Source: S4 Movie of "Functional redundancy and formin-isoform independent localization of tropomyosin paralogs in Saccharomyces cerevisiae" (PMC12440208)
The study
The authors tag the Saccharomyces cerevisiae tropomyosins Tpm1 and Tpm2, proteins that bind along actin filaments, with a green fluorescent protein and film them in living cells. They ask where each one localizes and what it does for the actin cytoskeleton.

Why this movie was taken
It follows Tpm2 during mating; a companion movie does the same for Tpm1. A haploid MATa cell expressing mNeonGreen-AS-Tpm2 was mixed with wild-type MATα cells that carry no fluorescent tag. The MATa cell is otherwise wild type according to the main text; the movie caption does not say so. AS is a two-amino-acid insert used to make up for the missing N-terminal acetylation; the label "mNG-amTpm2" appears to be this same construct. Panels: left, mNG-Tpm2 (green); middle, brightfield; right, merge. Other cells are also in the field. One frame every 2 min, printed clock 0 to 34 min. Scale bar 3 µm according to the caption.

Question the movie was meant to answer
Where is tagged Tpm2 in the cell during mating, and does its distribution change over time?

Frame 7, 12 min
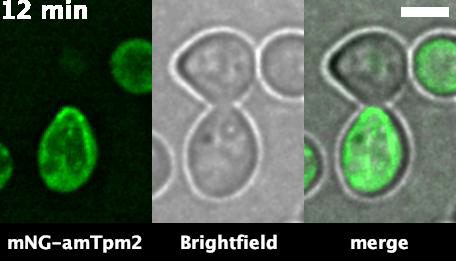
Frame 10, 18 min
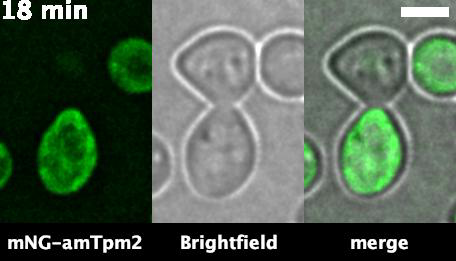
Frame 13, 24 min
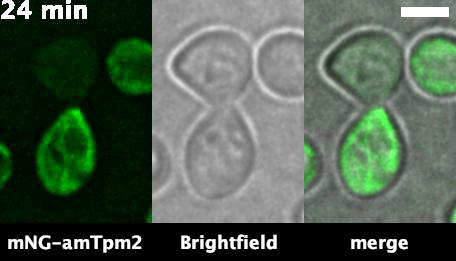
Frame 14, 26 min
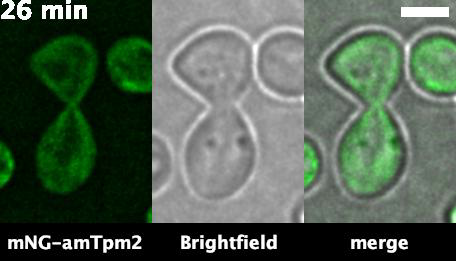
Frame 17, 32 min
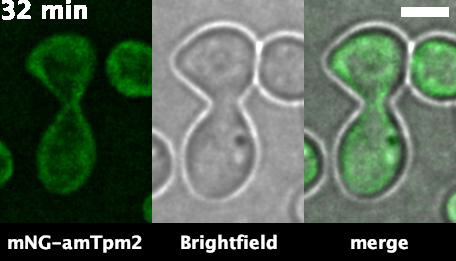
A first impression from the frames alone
Tpm2 compacts from a broad streaked cap into a narrow off-centre point as the pore opens. Seen: at 22 min Tpm2 forms the strongest tip cap of the movie, with short streaks running back from it. At 24 min, when the partner first fills faintly, the enrichment is a narrower beak displaced to one side of the neck. Established: fission yeast condense a formin- and tropomyosin-containing actin fusion focus before cell fusion. Inference: budding yeast may make a late, brief, aster-like concentration of cables carrying Tpm2, distinct from the earlier loose tip polarity. Crowding of cytoplasm by the two Tpm2-poor compartments behind the tip could also produce it. This is one pair sampled every 2 min.

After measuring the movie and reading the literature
Tpm2 tip cap peaks just before cells fuse
In the one mating pair filmed, tagged tropomyosin Tpm2 forms its largest cap at the contact tip in the last frame before the cells join and is weaker when mixing begins, but squeezing of the cap into a point is not shown, because the larger cap is overexposed and such falls also occur earlier without fusion.

Two haploid yeast cells fuse after each directs actin cables and secretion to the wall between them. The first reader proposed that Tpm2, a protein on those cables, condenses from a broad cap into a narrow off-centre point as the pore opens. This was one pair.

What came out against it comes first. The 22 min cap is overexposed (84 clipped pixels), which inflates its width relative to the later frame. When the 24 min frame is clipped equally, it is as wide (1.62 against 1.38 µm). The 24 min patch is also ordinary: 4 of 11 earlier frames are as narrow and 5 of 11 as far off-centre. The peak does not rise, as compaction would predict.

What is seen: at 22 min the tip carries the strongest cap of the movie, 2.11 times the rest of the cell against at most 1.70 earlier, with streaks behind it. At 24 min the partner begins to fill. The bright area is smaller even at levels below clipping, the left half of the tip has lost most, and what remains lies 0.42 µm to the right. From 26 min there is no cap.

My own simpler reading, that the cap is being lost as the pore opens, also needs limits. Cap signal falls to 0.55 of its value at 22-24 min, but it fell to 0.17 at 12-14 min with no fusion, then recovered. So the single fall is not tied to the pore; only its persistence afterwards is. The Tpm1 movie, one of one, also loses cap signal at first transfer, but it fluctuates too and has no last-frame surge. The 22 min maximum falling in the last of 12 frames has a 1 in 12 chance.

Untested: cause, actin content, and any condensation between frames. Crowding of free cytoplasm is unlikely to make the 22 min cap but has no control here.

The paper calls this signal the fusion focus, shows this pair, and plots its fall around fusion for three events per strain. Its montage skips 24 min. The text places the decline 2-4 min before fusion, while this movie peaks at -2 min and the plotted wild-type Tpm2 mean is flat until then. Coalescence of a tropomyosin-bearing focus is known in fission yeast, and Bem1 focusing at contact sites in budding yeast.

Verdict: a real, already reported cap, strongest just before fusion in one pair. Compaction is not supported.

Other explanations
1. True late condensation. For: known in S. pombe; Bem1 focuses at S. cerevisiae contact sites; small neck spots persist in bnr1-deletion montages and in S3 frame 13. Against: peak does not rise, bright area falls, width and offset lie in the earlier range, and the narrowing vanishes with matched clipping. The needed test, fast unclipped z-stacks, cannot be run here. About 0.08.
2. Crowding of free cytoplasm by the Tpm2-poor compartments behind the tip. For: they are visible at 22-24 min and could shape the beak. Against: excluding volume should not raise free protein above open cytoplasm, but the 22 min tip is at least 1.71 times the body's 95th percentile. Frames 1, 3, 5, 6 and 7 also exceed 1.4 without such a surge. No free-protein control exists, so not excluded. About 0.1.
3. Focus, deconvolution or clipping. For: clipping alone can account for the measured narrowing; the figure images are deconvolved; pair sum is not conserved. Against as the cause of the surge: clipping can only hide signal, and the neighbour is stable. About 0.12 as the main cause of the 22-24 min change.

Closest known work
Nearest: PMC12440208 (opened, source): same proteins, same pair, tip focus and its fall at fusion. Left as new: only the unreported shape and position, which do not survive testing, and a last-frame maximum in one pair.
PMC9592052 (opened passages): mNG-Cdc8 at the S. pombe fusion focus with cables radiating from it; different species.
PMC5409535 (opened passages): S. pombe focus coalesces from a broad distribution; Cdc8 zone width measured; the coalescence described is part of focus formation, before its stabilization.
PMC9671092 (opened passages): Fus1 IDR condenses the focus; Cdc8 focus intensity at fusion time; S. pombe formin.
PMC12363806 (opened passages, preprint): S. cerevisiae Bem1 focuses and stays clustered at contact sites, 2 min linescans up to fusion; polarity marker, not tropomyosin.
PMC3718343 (opened passages, review): Bni1, Spa2 and tpm1 affect S. cerevisiae fusion.
PMC4384723, PMC5088570: tried, not available. PMC8824340, PMC9027094: search results only.

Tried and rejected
Compaction of conserved material: not supported. Off-centre position as specific to opening: rejected, 5 of 11 earlier frames are as far off. My own first reading, that the fall marks pore opening: narrowed, since a larger relative fall occurs at 12-14 min. Narrowing as a firm measurement: withdrawn after the matched-clipping test. Bleaching or lamp change: rejected by stable neighbour. Repeated frames: none. Stage drift as cause of the offset: rejected by measuring from the contact midpoint. The scale bar in a check was mis-measured (149 px); corrected to 48 px, 0.0625 µm/px, and nothing in µm is taken from a check. S3 widths are approximate because its tip is oblique and clipped.

